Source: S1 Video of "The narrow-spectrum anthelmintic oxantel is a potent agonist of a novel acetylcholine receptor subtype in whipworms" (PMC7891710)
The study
The authors look for the molecular target of oxantel, a cholinergic anthelmintic drug used against whipworms (Trichuris). They cloned an acetylcholine receptor subunit, Tsu-ACR-16-like, from the pig whipworm T. suis, and studied it in Xenopus oocytes and in the free-living nematode Caenorhabditis elegans.

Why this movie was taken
It accompanies the C. elegans motility tests. Adult wild-type N2 worms and recombinant worms carrying Tsu-acr-16-like under the body wall muscle promoter myo3 are filmed together in one field after 24 h in M9 buffer with 500 µM oxantel. Recombinant worms were made in the N2 background and also carry pmyo2::gfp, a transformation marker that makes the pharynx fluoresce green; wild-type worms have no green pharynx. The GFP only identifies the recombinant worms; it does not report receptor location or activity. Worm bodies appear dark on a dim green background. Single panel; a printed clock runs from 0 to about 5 s. No scale bar is visible.

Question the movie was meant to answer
After 24 h in oxantel, how do worms with and without a green pharynx move, and does their motility differ?

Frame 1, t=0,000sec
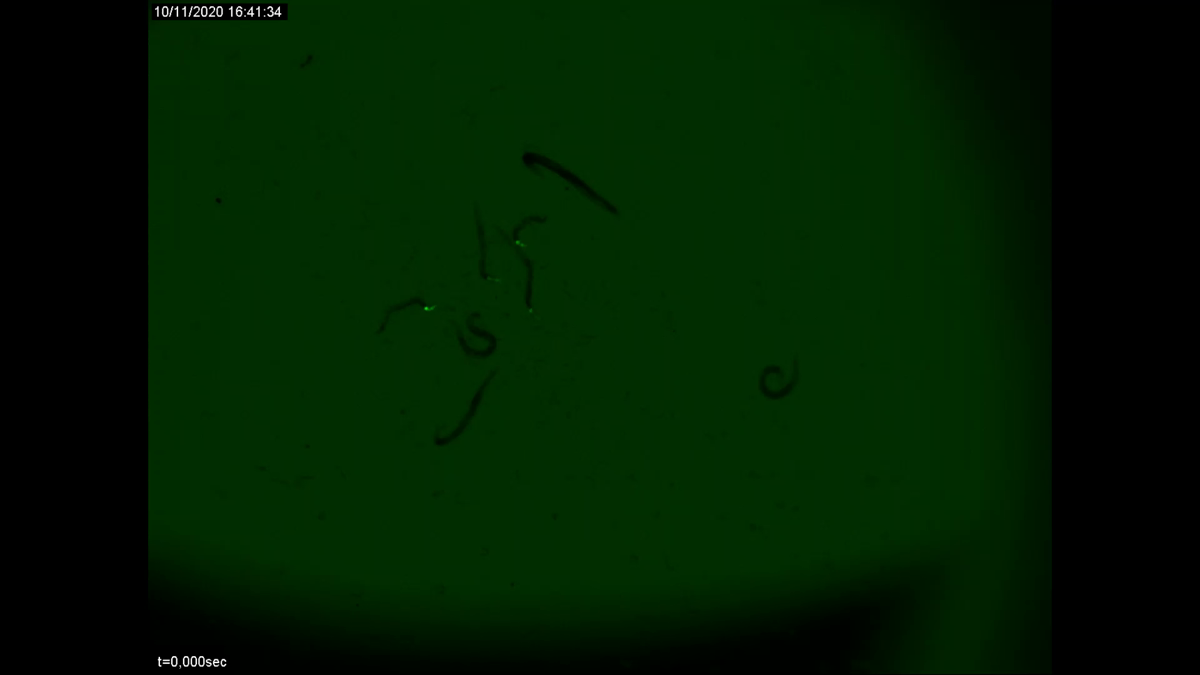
Swimming in *C. elegans* depends on alternating contraction of dorsal and ventral body wall muscle. Cholinergic motor neurons excite one side while GABAergic neurons relax the other, and in drug-free liquid this normally gives rapid, roughly C-shaped bends at about two cycles per second. Wild-type muscle detects acetylcholine through levamisole-sensitive receptors and the nicotine-sensitive ACR-16 receptor. The recombinant worms add the whipworm subunit Tsu-ACR-16-like to that muscle. If it forms an oxantel-gated cation channel there, the drug could hold muscle depolarised, or desensitise its receptors, and disrupt the rhythm. Wild-type worms in the same drop control for oxantel acting on native targets.

After 24 h in oxantel, four worms carry the pharyngeal GFP marker, which identifies the head and genotype but says nothing about receptor in the muscle. Their bodies are fairly straight or gently curved, with a sharp bend near the head in some. Of the four clearly visible unmarked adults, one is S-shaped and one strongly curled, so wild-type muscle can still hold deep bends; the other two are straighter, with a hooked end. The marked worms look slimmer, and three of the four are clearly shorter too, perhaps from younger age, poor growth, a transgene effect or muscle held contracted along both sides. Posture alone cannot separate active bending from sustained contraction, so paralysis cannot be judged yet.

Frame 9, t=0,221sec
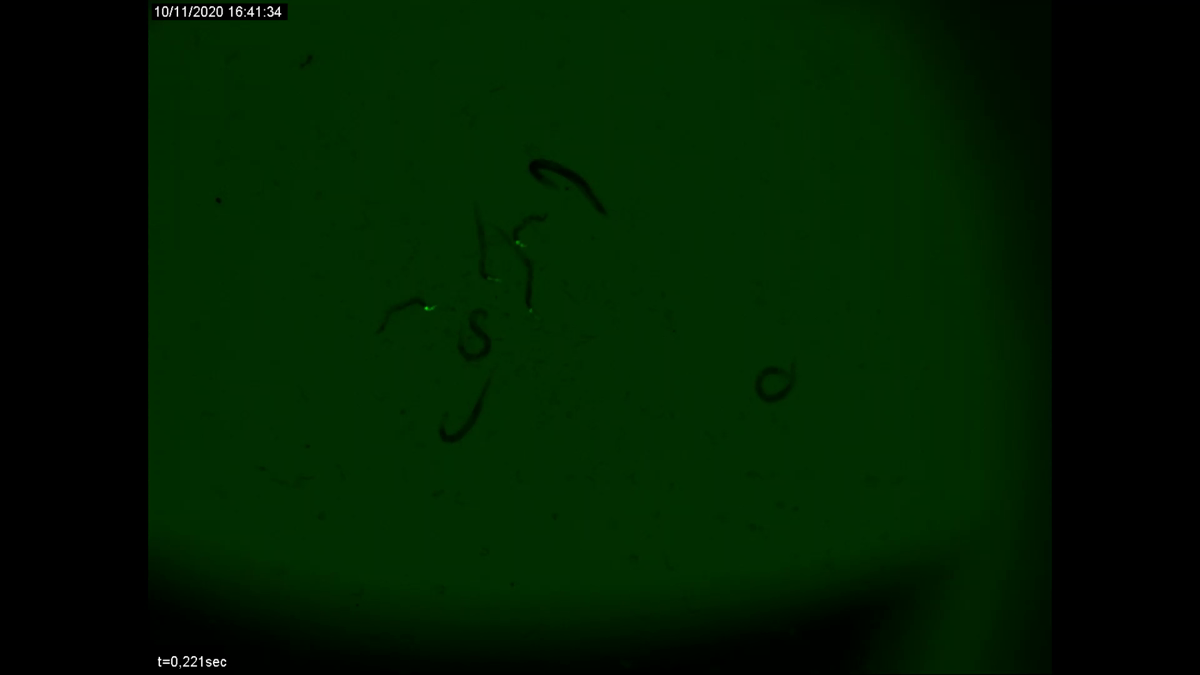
The wild-type body wall muscle is still contracting actively enough to drive bending after 24 h in oxantel. All four unmarked adults change shape within 0.22 s. In the two straighter ones, the hook at one end deepens and the bend extends along the body, turning each into a cane or J shape. The curled worm begins to unwind, its tucked-in end swinging outward so that the coil widens, and the S-shaped worm shifts its curves. The deep bends seen at the start were therefore part of active movement, not fixed contracture. A travelling bend needs one side to shorten while the opposite side yields, so native excitation and cross-inhibition probably still work.

The four worms with a GFP-marked pharynx essentially keep their postures, even at their sharp bends; at most, the tail tip of the one nearest the largest wild-type worm lifts slightly. This interval is nearly half a normal swim cycle, so a steadily swimming worm should have changed visibly. Oxantel acting through Tsu-ACR-16-like in muscle could explain the stillness, but a pause or poorer health is still possible.

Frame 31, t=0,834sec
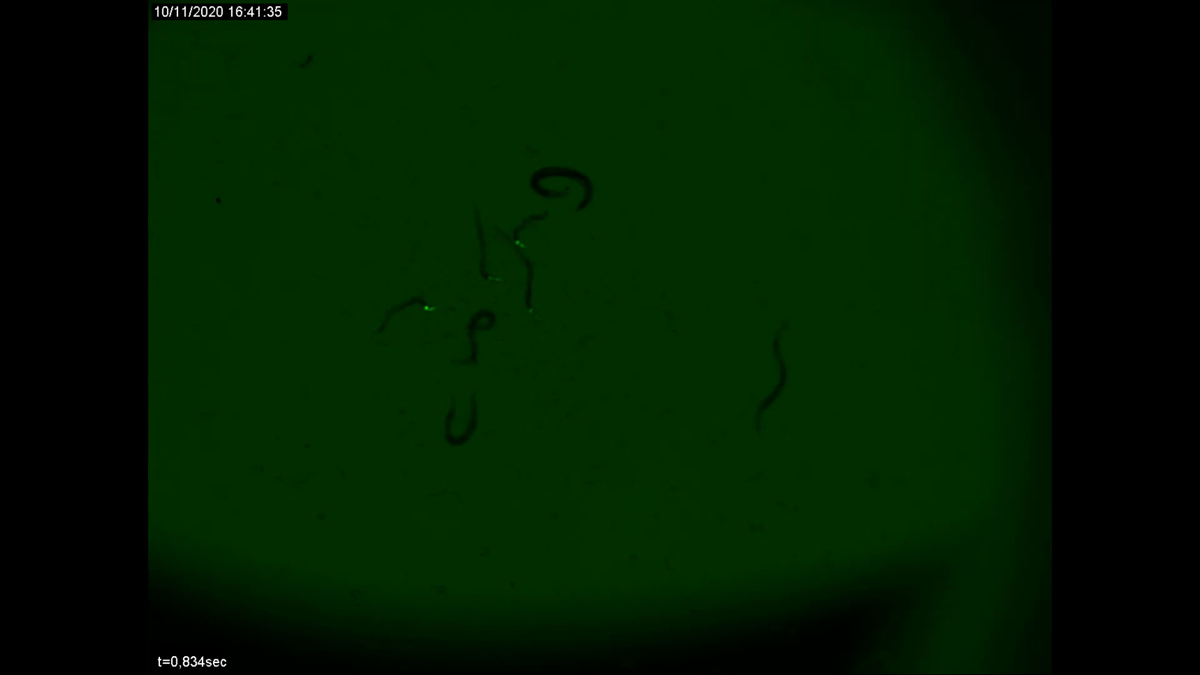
Wild-type muscle is switching which side contracts, direct evidence that excitation and relaxation still alternate. The curled worm uncoils within about 0.2 s, passes through an S shape as part of its body bends the opposite way, and ends in a shallow wave. The other three move more slowly: the largest bends progressively from a cane into an open ring, the S-shaped worm tightens one curve into a loop as the other straightens, and the J-shaped worm curls its hook further, then opens into a U. The slow, deep bends of these three may reflect partial oxantel action on native receptors or 24 h without food; no drug-free worms are here to tell.

Three marked worms keep their postures through 0.83 s, more than one normal swim cycle; the one nearest the largest worm only straightens its arched rear slightly, with nothing yet touching it. A momentary pause between strokes is therefore less likely, but wild-type worms left in liquid also enter quiescent rests lasting minutes (PMC2834598), which a few seconds cannot exclude. Sustained depolarisation and receptor desensitisation both remain possible.

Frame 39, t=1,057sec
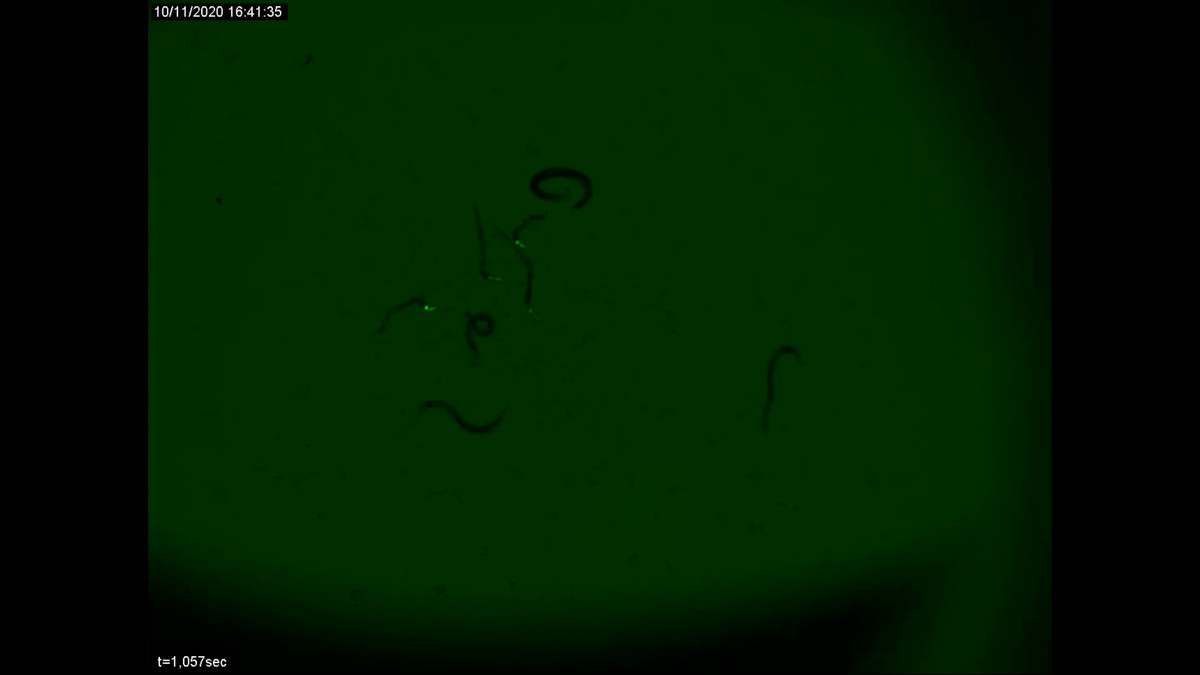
Wild-type muscle keeps handing contraction from one side of the body to the other, now in a second animal. The U-shaped worm opens within about 0.2 s, and one arm bends the opposite way to make an S. That arm's previously shortened muscle must have relaxed while the opposing muscle shortened, as expected if cholinergic excitation and GABAergic inhibition still alternate. In the shallow-wave worm, the mid-body bend flattens as an opposite bend at one end deepens into a hook, probably a new wave entering the body. The looped worm rounds its coil more slowly as its free end straightens.

The largest wild-type worm barely changes its open ring, so even a moving animal can hold a bend for 0.2 s. The stronger evidence in the marked worms is duration: none has made a swimming bend in just over 1 s, and the only change is the slight, gradual straightening of one rear body. That is consistent with a muscle block through Tsu-ACR-16-like but does not prove it.

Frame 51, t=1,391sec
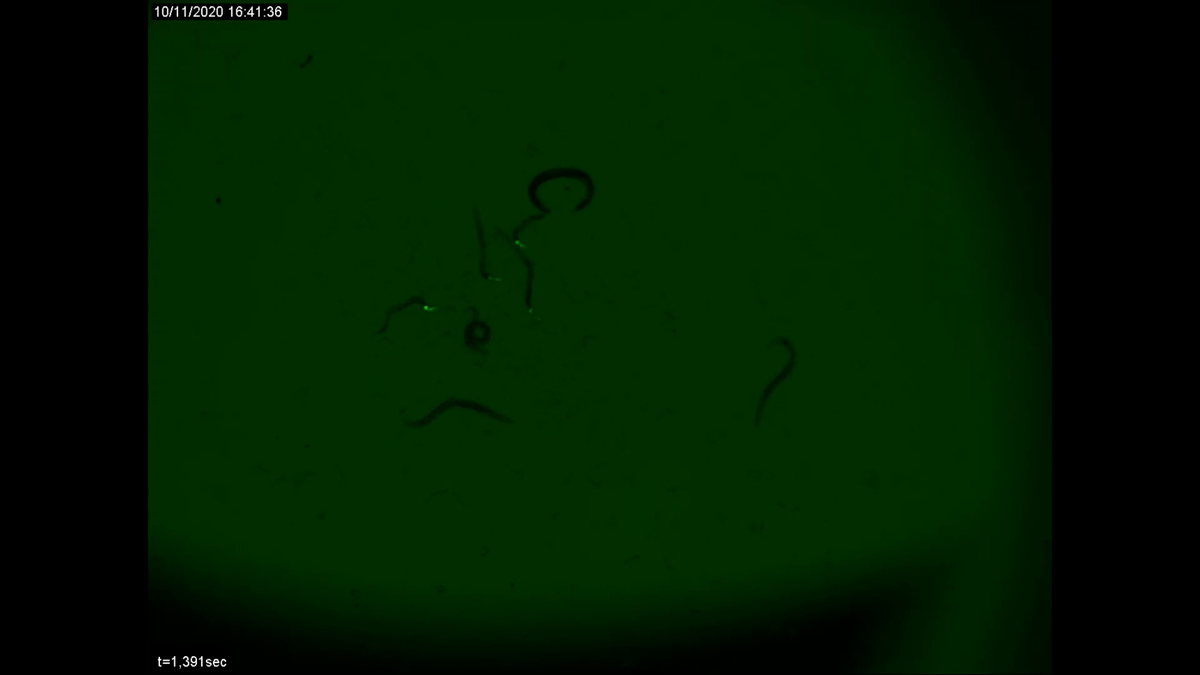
Wild-type motor circuits are sending bends along the body, not just switching sides locally. In the S-shaped worm, the bend near one end deepens, then moves to mid-body within 0.33 s as the older opposite bend flattens out at the far end. In the hooked worm, the hook opens by about 0.17 s and the same end then curls the opposite way, while the original curvature persists further along the body. This supports the earlier guess that a new wave was entering. Successive muscle segments must contract and relax in sequence. If sustained, a reversal in about 0.33 s would give roughly 1.5 cycles per second, so not all wild-type bending is slow. The largest worm only opens its ring into a C, and the looped worm draws its free part into a tighter coil.

The four marked worms still make no swimming bend by 1.39 s, beside neighbours completing reversals in the same drug. The one nearest the largest worm has slowly straightened its arched rear since the start, and the largest worm's end only now reaches it, so contact did not start that change. The contrast strengthens the association with the transgene but does not identify the muscle mechanism.

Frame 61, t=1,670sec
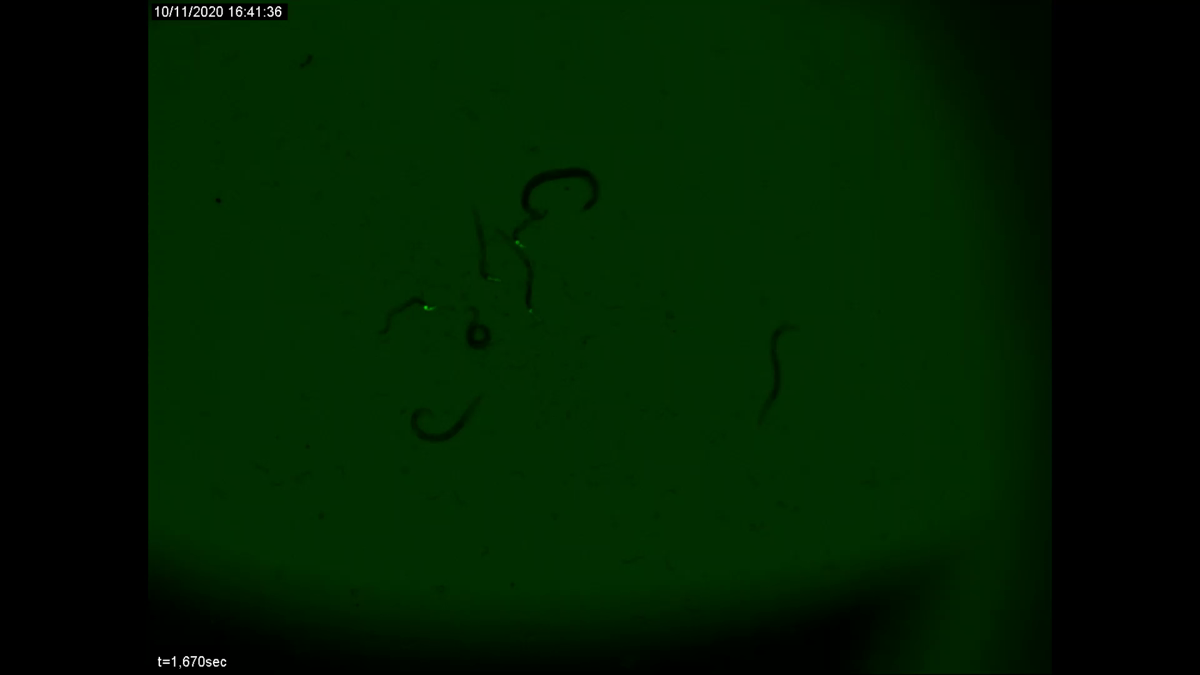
Wild-type body wall muscle is sustaining a propagated, alternating rhythm, not just single reversals. In the wild-type worm lying apart from the others, the bend near one end passes to mid-body within about 0.22 s, and that end then begins curling the opposite way. Because it also reversed in the last interval, the same end has now gone through roughly one cycle in about 0.6 s, near 1.6 per second, not far below normal drug-free swimming. In other work, worms lacking GABA transmission swim more slowly (PMC7986531), so this pace suggests that cross-inhibition largely works here. In the other undulating worm, the mid-body arch flattens and an opposite bend deepens into a hook, so one side's muscle must yield as the other shortens.

Native receptors evidently still support this cycling in oxantel, but not equally in every worm: the largest only reshapes its C, and the looped worm stays coiled, as if contraction persists on one side.

None of the marked worms swims by 1.67 s, about three normal cycles, even where the largest wild-type worm moves against one of them. The one beside the looped worm has nevertheless begun to change: the rear of its arch sags by nearly a body width, sharpening the bend near its tail. Weak muscle activity or a limp body yielding to moving fluid could do this.

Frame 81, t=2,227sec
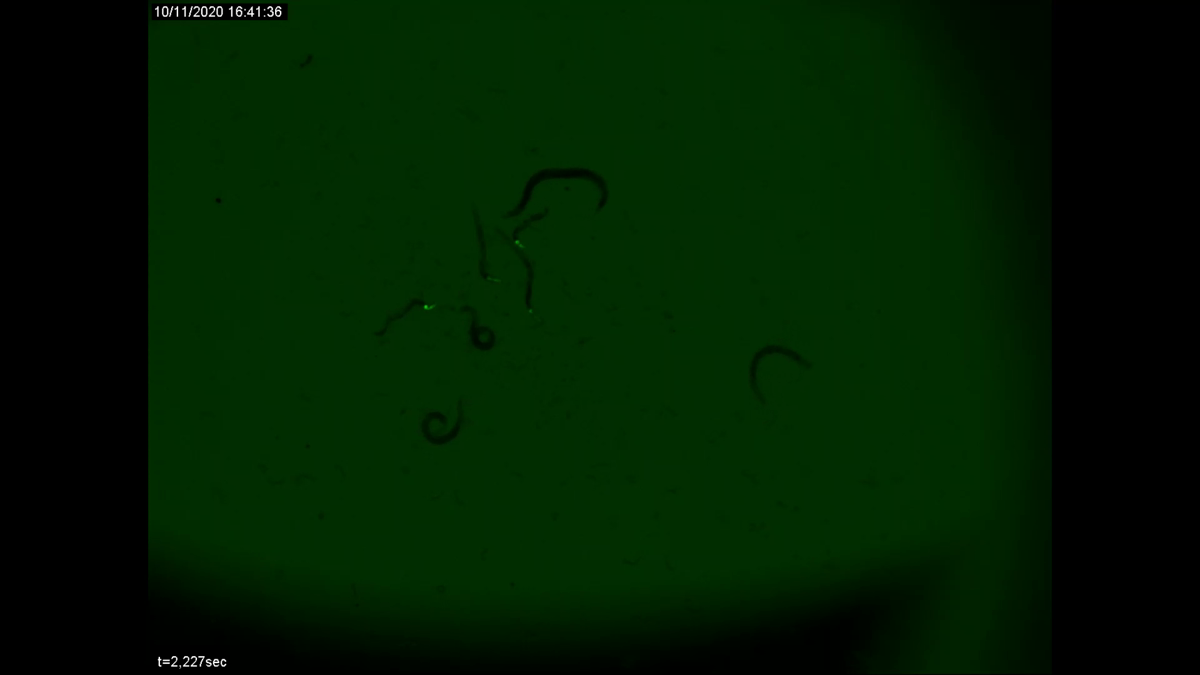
The largest wild-type worm now shows that its muscle can also switch sides: the inward hook at one end of its C straightens and, within the last 0.1 s or so, swings outward, so the opposing muscle has taken over there. In the worm lying apart, a hook at one end travels to mid-body and becomes a broad C while that end straightens behind it. This takes about 0.5 s, so the earlier 1.6 cycles per second was not a steady rate. The other undulating worm only tightens its hook into a spiral, and the looped worm stays coiled while its free end bends toward the head of the marked worm beside it.

Three marked worms largely keep their postures at 2.23 s. The fourth, beside the looped worm, slowly loses its arch: over this interval the height falls by more than half, leaving a shallow wave, and its pharynx begins to turn. Its tail and head ends stay nearly in place while the middle sinks, so the body is bending rather than merely drifting, but weak muscle activity and passive bending by moving fluid both remain possible. None makes a swimming bend, so the contrast holds.

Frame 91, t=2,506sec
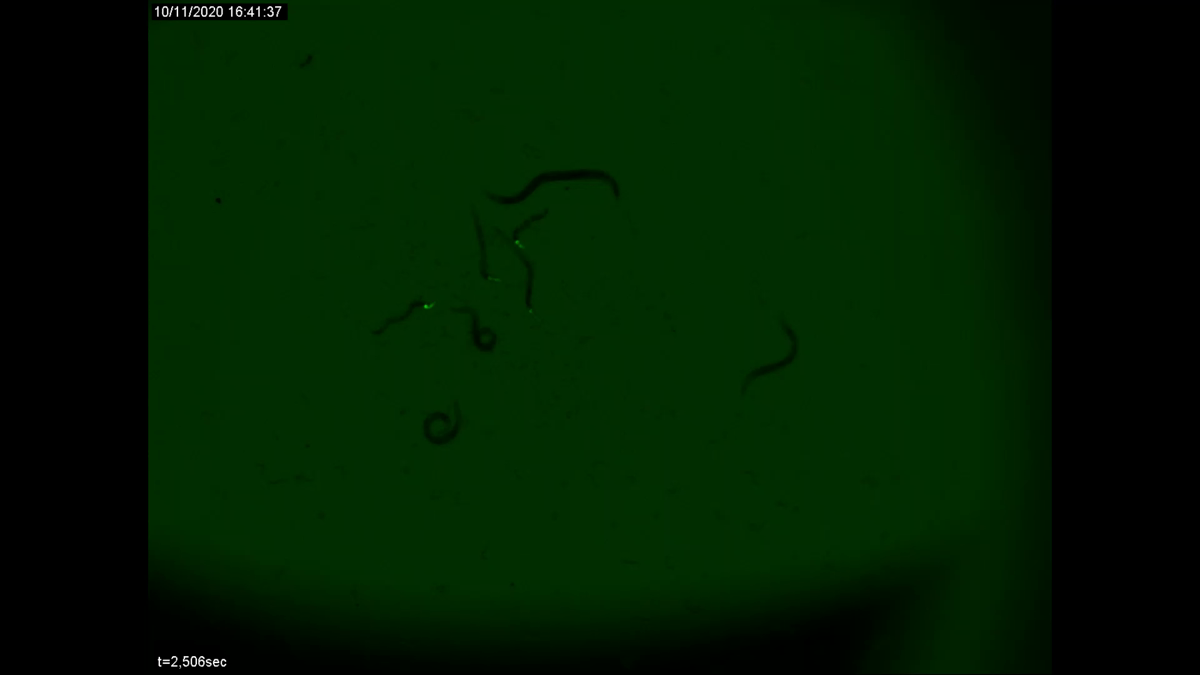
The wild-type swimming circuit reverses the bend and passes it along the body again, now in two worms at different speeds. In the worm lying apart, the muscle that shaped the broad C relaxes at one end within about 0.06 s. The opposing muscle then takes over, so that end curls the other way and the new bend deepens and moves inward while the older one flattens toward the far end. This reversal takes about 0.28 s, again near normal swimming pace if repeated. The largest worm extends its outward swing more slowly into a shallow S as its opposite hook partly opens, so the takeover seen earlier is spreading. The spiral worm closes further, and the looped worm stays coiled, moving mainly its free end.

No marked worm makes a swimming bend by 2.51 s, about five normal cycles. The one beside the looped worm keeps reshaping slowly, however: its arch is now gone, its body is slightly wavy, and its head turns by about 10 degrees. The looped worm's free end is close to that head and may be pushing fluid past it, but residual muscle activity is an equally open reading. The failure to swim fits impaired muscle excitability, and the movie cannot separate persistent depolarisation from desensitisation.

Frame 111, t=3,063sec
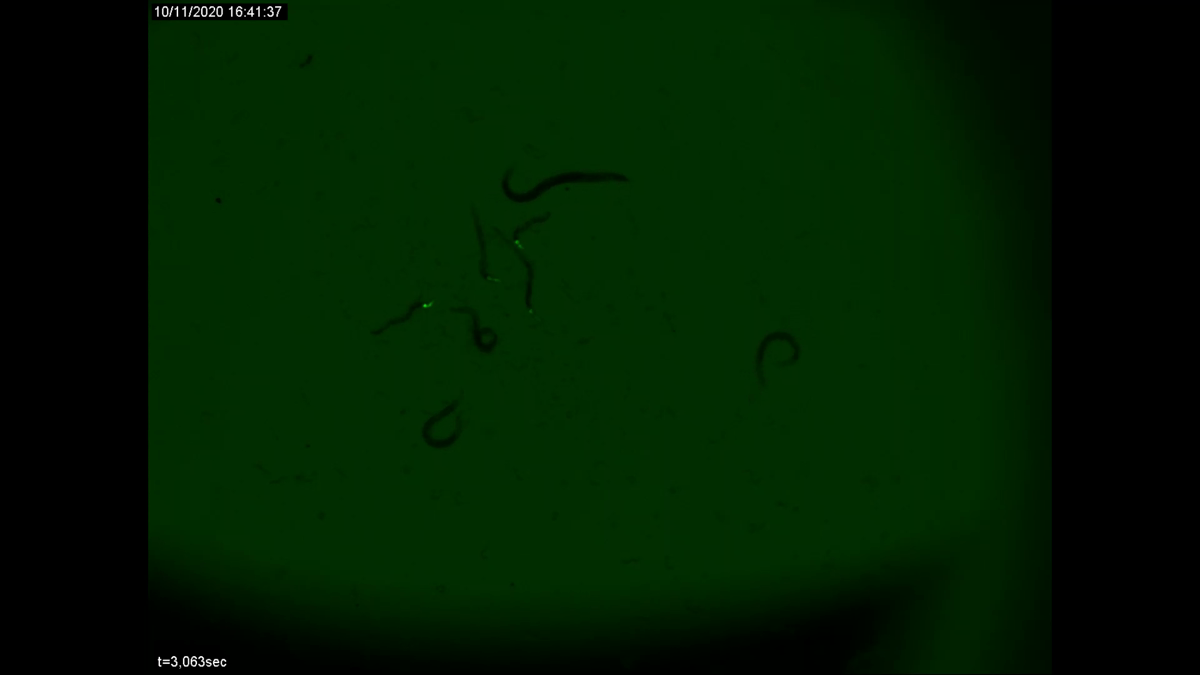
Wild-type muscle shows that it can also let go of a prolonged one-sided contraction. The spiral worm holds its coil for most of this interval, then opens into a teardrop-shaped loop within the last 0.1 s or so, so the shortened side must have begun to yield. A held coil is therefore not necessarily an oxantel-induced contracture.

In the worm lying apart, the end that had just reversed straightens and bends back the opposite way within about 0.17 s. That bend then deepens over 0.4 s into a broad hook spanning much of the body. Its muscle switches sides quickly but holds each bend for a variable time. In the largest worm, the new bend deepens into a full hook as the old one at the far end straightens, completing a slow takeover begun about 0.9 s ago. The looped worm barely changes.

No marked worm makes a swimming bend by 3.06 s, about six normal cycles, but they are not all frozen. The one beside the looped worm now curves slightly the opposite way from its starting arch, and its head has turned about 25-30 degrees since about 1.5 s. That slow, shallow reversal took over a second, whereas wild-type neighbours reverse in about 0.3 s. It is either severely weakened muscle activity or passive bending, so complete paralysis of every marked worm cannot be claimed.

